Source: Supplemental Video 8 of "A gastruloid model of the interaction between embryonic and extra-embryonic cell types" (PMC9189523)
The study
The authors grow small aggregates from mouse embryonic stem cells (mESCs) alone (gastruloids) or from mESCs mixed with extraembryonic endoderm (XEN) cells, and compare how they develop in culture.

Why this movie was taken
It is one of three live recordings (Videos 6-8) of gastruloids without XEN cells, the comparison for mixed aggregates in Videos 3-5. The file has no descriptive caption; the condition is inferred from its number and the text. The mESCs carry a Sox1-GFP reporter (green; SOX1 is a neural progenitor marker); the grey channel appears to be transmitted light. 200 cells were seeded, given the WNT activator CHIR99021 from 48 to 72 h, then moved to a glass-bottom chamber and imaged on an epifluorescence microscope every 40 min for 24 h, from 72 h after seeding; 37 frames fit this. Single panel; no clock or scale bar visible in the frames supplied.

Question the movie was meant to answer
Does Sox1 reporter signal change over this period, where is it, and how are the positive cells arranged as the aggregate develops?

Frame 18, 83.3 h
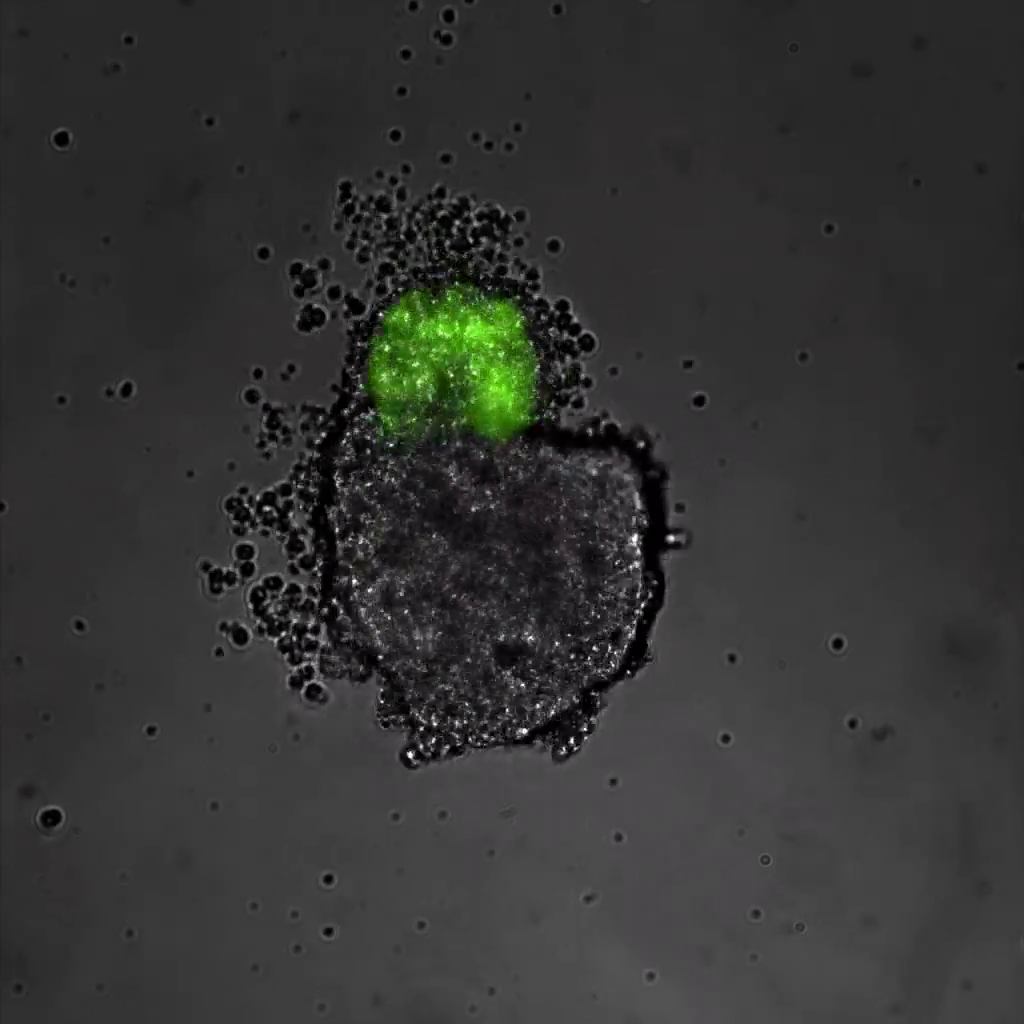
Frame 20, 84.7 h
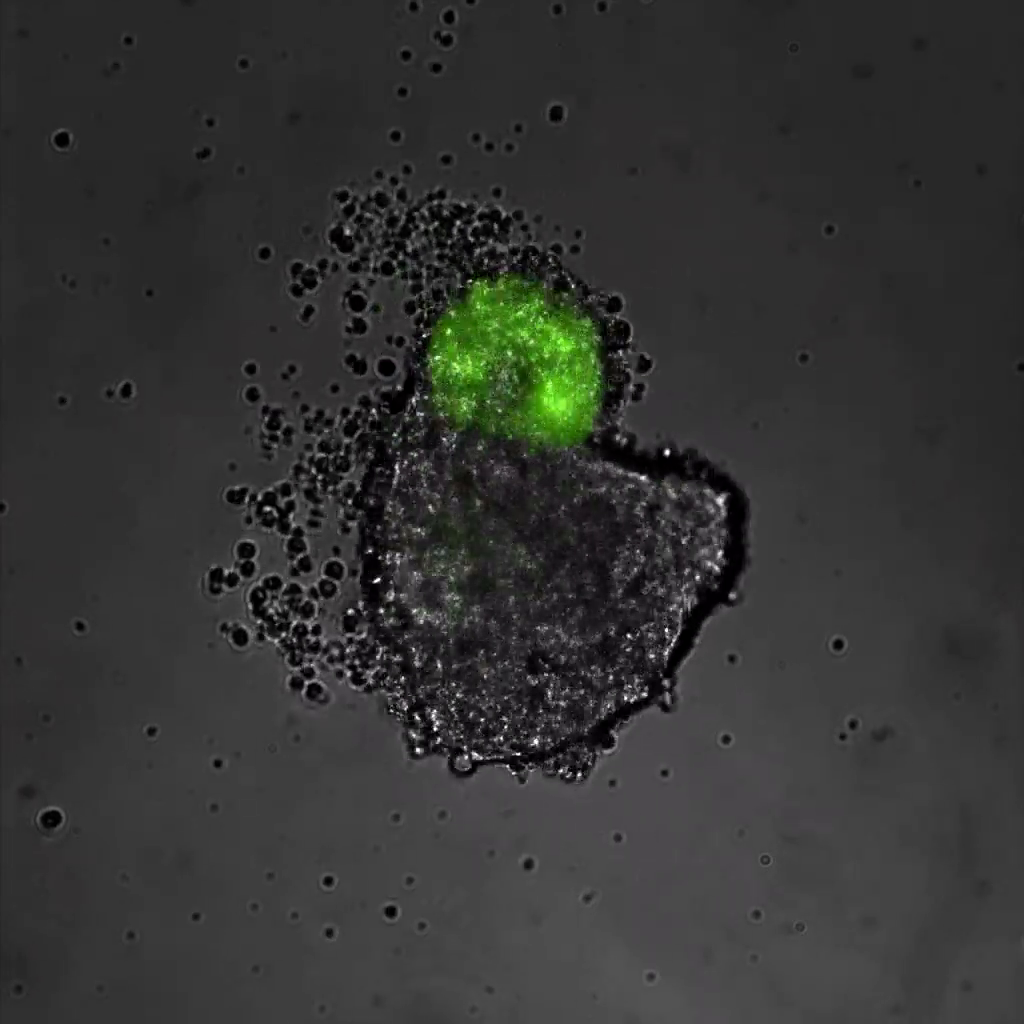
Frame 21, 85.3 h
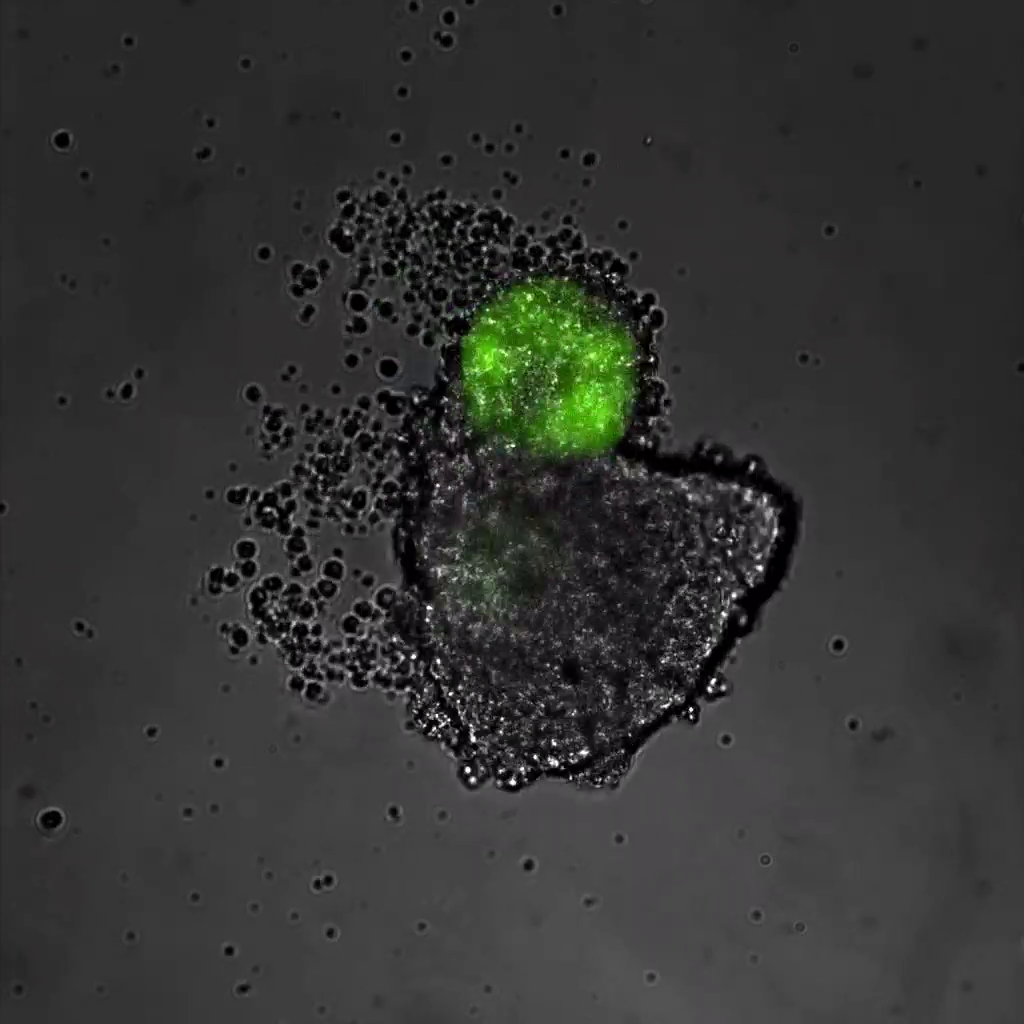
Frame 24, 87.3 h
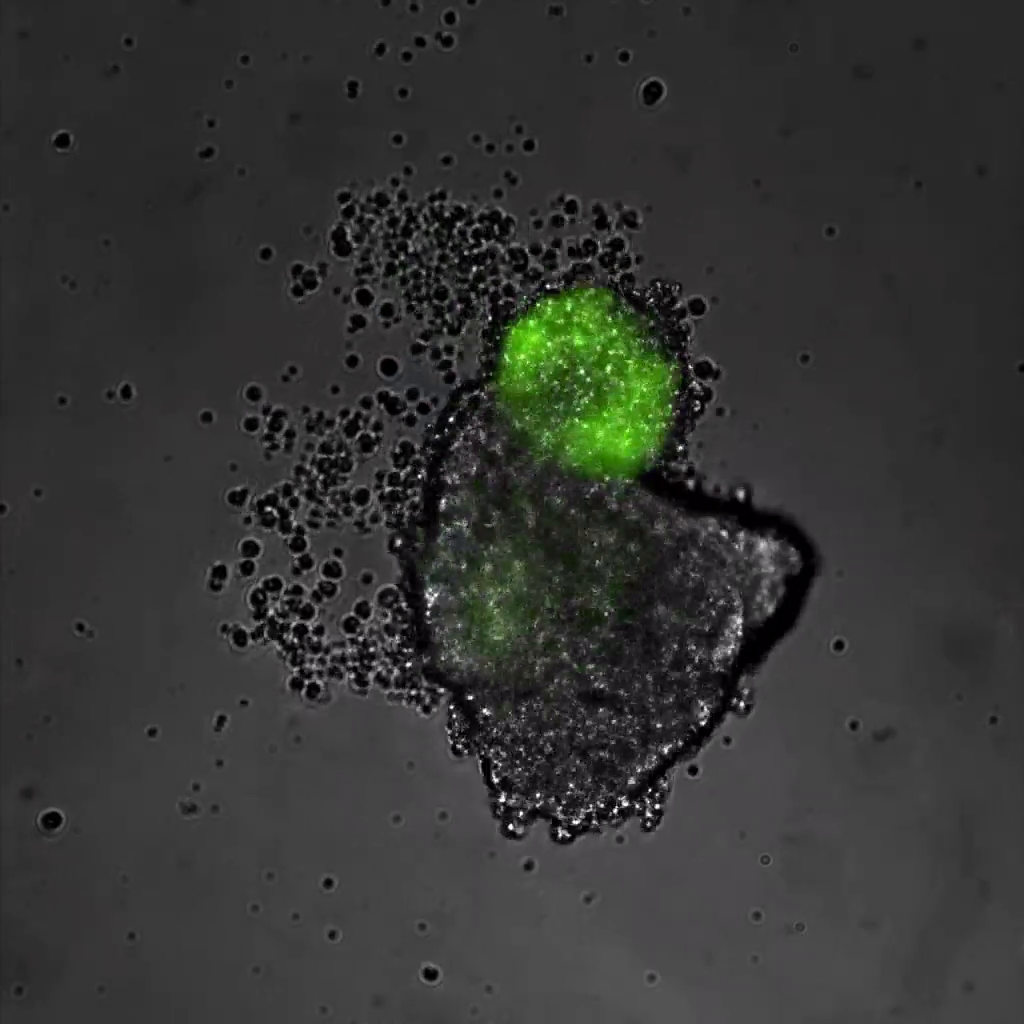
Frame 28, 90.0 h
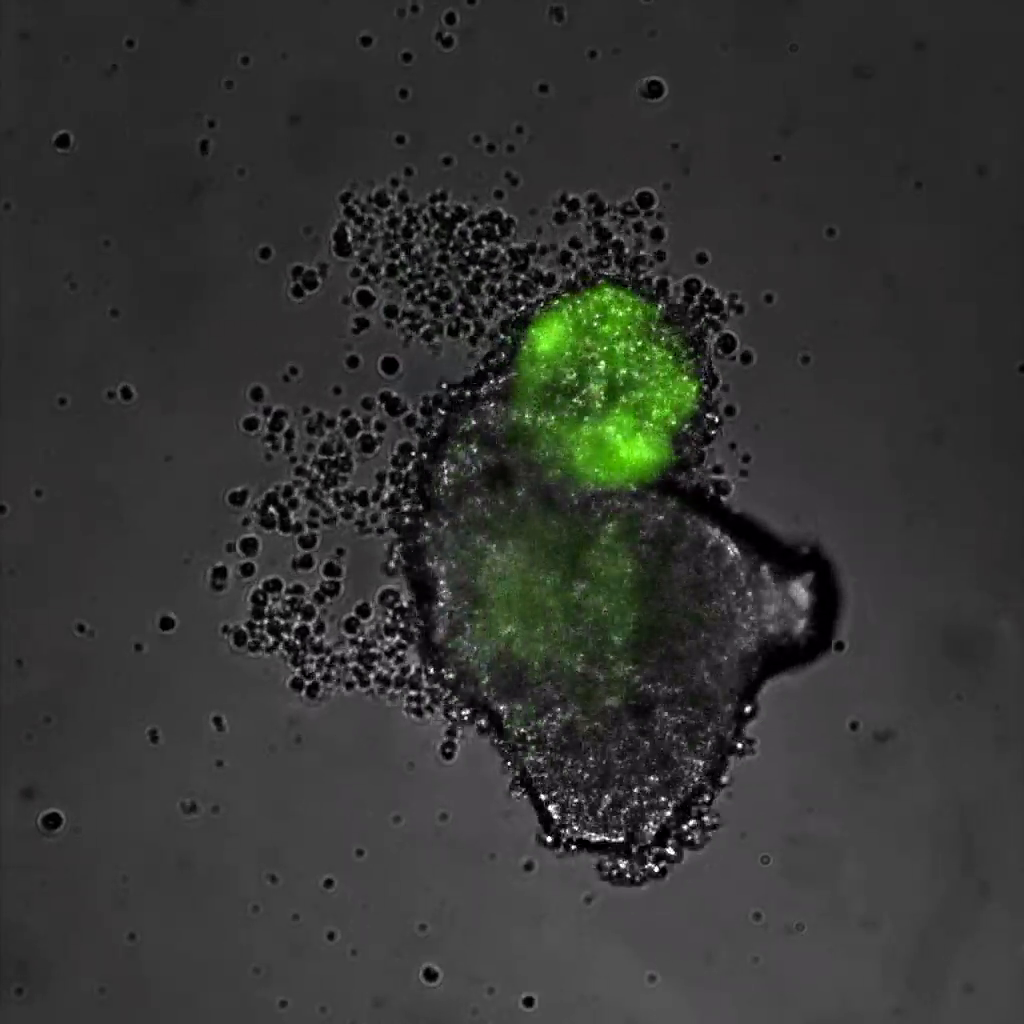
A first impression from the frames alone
The body seems to take on a second polarity, roughly across the first lobe-body axis. Frames: between 83.3 and 84.7 h the shoulder beside the notch squares off and sharpens, and in the same interval faint Sox1 reporter first appears toward the opposite flank. The shoulder later becomes the arm, which points away sideways from the lobe-body line, while the interior Sox1 group occupies the middle and opposite side and the arm stays reporter-poor. Inference: the body may have broken symmetry again, with one neural-like side and one extending side, so the first lobe need not be the anterior end of the axis that finally elongates. The near-simultaneous onset could be coincidence or one turn of the aggregate revealing both.

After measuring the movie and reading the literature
Two outgrowths, one sideways, in one gastruloid
In one of three gastruloids, a new group of nerve-progenitor cells lit up on the side away from a sideways-growing arm, but a second bulge also grew along the original axis and the parts partly realigned, so a second body axis is possible but not shown.

The tests that would settle this finding, a posterior marker, 3D imaging and many aggregates, are not available. What follows is one aggregate out of three gastruloid recordings.

The gastruloid begins as a bright Sox1 lobe on a round, reporter-poor body. The first reader saw a shoulder sharpen beside the notch while Sox1 appeared on the other flank, and read this as a second polarity across the first.

The observation is real. The shoulder is a corner by 82.7 h and becomes an arm. A separate Sox1 patch appears at about 84.0 h and grows steadily. Focus and saturation do not explain it, although the lobe itself dimmed early for an untested reason. The arm leaves the lobe-body axis at about 110 degrees at 84.7 h, falling to 80 at 91.3 h (error about 8 degrees).

Several measurements weaken the interpretation. My first arm-to-group angle used a centre shifted toward the arm. Corrected, the group lies only 104-125 degrees from the arm at onset and reaches 154-157 degrees by 90 h; it also moves from the flank to less than half a body radius from the centre. A random site would be that far from the arm about one time in three. A second reporter-poor bulge grows within 15 degrees of the original axis, from 1.0 to 1.63 body radii, starting after the arm. Later the body swings about the lobe, and by 96 h the new group points to within 15 degrees of the axial bulge, with the arm about 58 degrees off. Two bulges at once argue against one unbranched axis in projection, but roll could not be measured.

No sideways arm forms in the other two gastruloids, whose far ends stay within 21 degrees of the axis. Movie 6 gains a later Sox1 tongue without an arm, though it joins the lobe; XEG movies 4 and, weakly, 5 gain later Sox1 domains.

The best-supported account, about 60%, is an aggregate extending at two places while a later Sox1 population arises in its body. A true second polarity is about 15%. The source paper says only that gastruloid Sox1 cells appear and stay unorganized, shows movie 6, and shows irregular untreated gastruloids at 96 h. Multiple elongations and a Sox1-negative tip are known from PMC4302915, and multiple axes and lateral Sox1 from PMC5702072. What is left as new is the time course in one aggregate. No causal link between arm and Sox1 is shown.

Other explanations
1) True second polarity, new Sox1 side opposed to a new extending side: about 15%. For: arm and group near in time (1.3-2 h) and 154-157 deg apart at f28-30. Against: only 104-125 deg apart at onset; the original axis also extends; the group ends 15 deg out of line with lobe and axial bulge; 1 of 3 gastruloids; no posterior marker.
2) A single axis whose sideways arm is only projection or bending: about 15%. For: the lobe-group line swings about 24 deg in one 40-min step (f30-31) and offsets shrink. Against: two bulges are visible together. Roll could not be measured, so this is not excluded for the arm-group angle.
3) Adhesion to glass drawing out the arm: about 5%. For: abrupt swings; several posterior streams on laminin. Against: that surface was coated; movies 6-7 stay single-axis. Adhesion itself untested.
4) Other, including chance fusion of two aggregates before imaging: about 5%, no evidence either way.
Reporter delay and display threshold limit any reading of the order shoulder-before-Sox1.

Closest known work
Nearest: PMC4302915 (passages opened). Aggregates with CHIR: those of 800 cells tend to show multiple elongations, 'multiple protrusions' is a scored class, and a region within the tip is Sox1::GFP-negative. Same: several outgrowths, reporter-poor tip. Left as new: the time course of a separate Sox1 group appearing after a sideways shoulder, in one 200-cell aggregate.
PMC5702072 (passages opened): CHIR from 24-72 h gives more than one focus of elongation and T; at 120 h Sox1 and Sox2 lie to one side, described as perpendicular to the AP axis. Differs: longer pulse for multiple axes; fixed 120 h samples for Sox1.
PMC13752376 (passages opened): on laminin, gastruloids break symmetry several times; free-floating ones make one axis. Differs: coated surface, flattened.
PMC9189523: source, opened. PMC11607688 and PMC10866519: search openings only, not opened.

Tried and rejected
Frame-to-frame texture tracking for body rotation: few matched patches at f14-24 and low correlation in all three gastruloid movies until late, so neither roll nor its absence can be claimed. Automatic outline merged with shed debris; outlines were drawn by hand. First arm-group angle used a centre biased toward the arm; replaced by the inscribed-circle centre, which weakened 'opposite' at onset. Focus or saturation as cause of the new patch: not supported. Lobe cells spreading inward: the patch first appears separated from the lobe by dark body, but an out-of-plane link is possible.

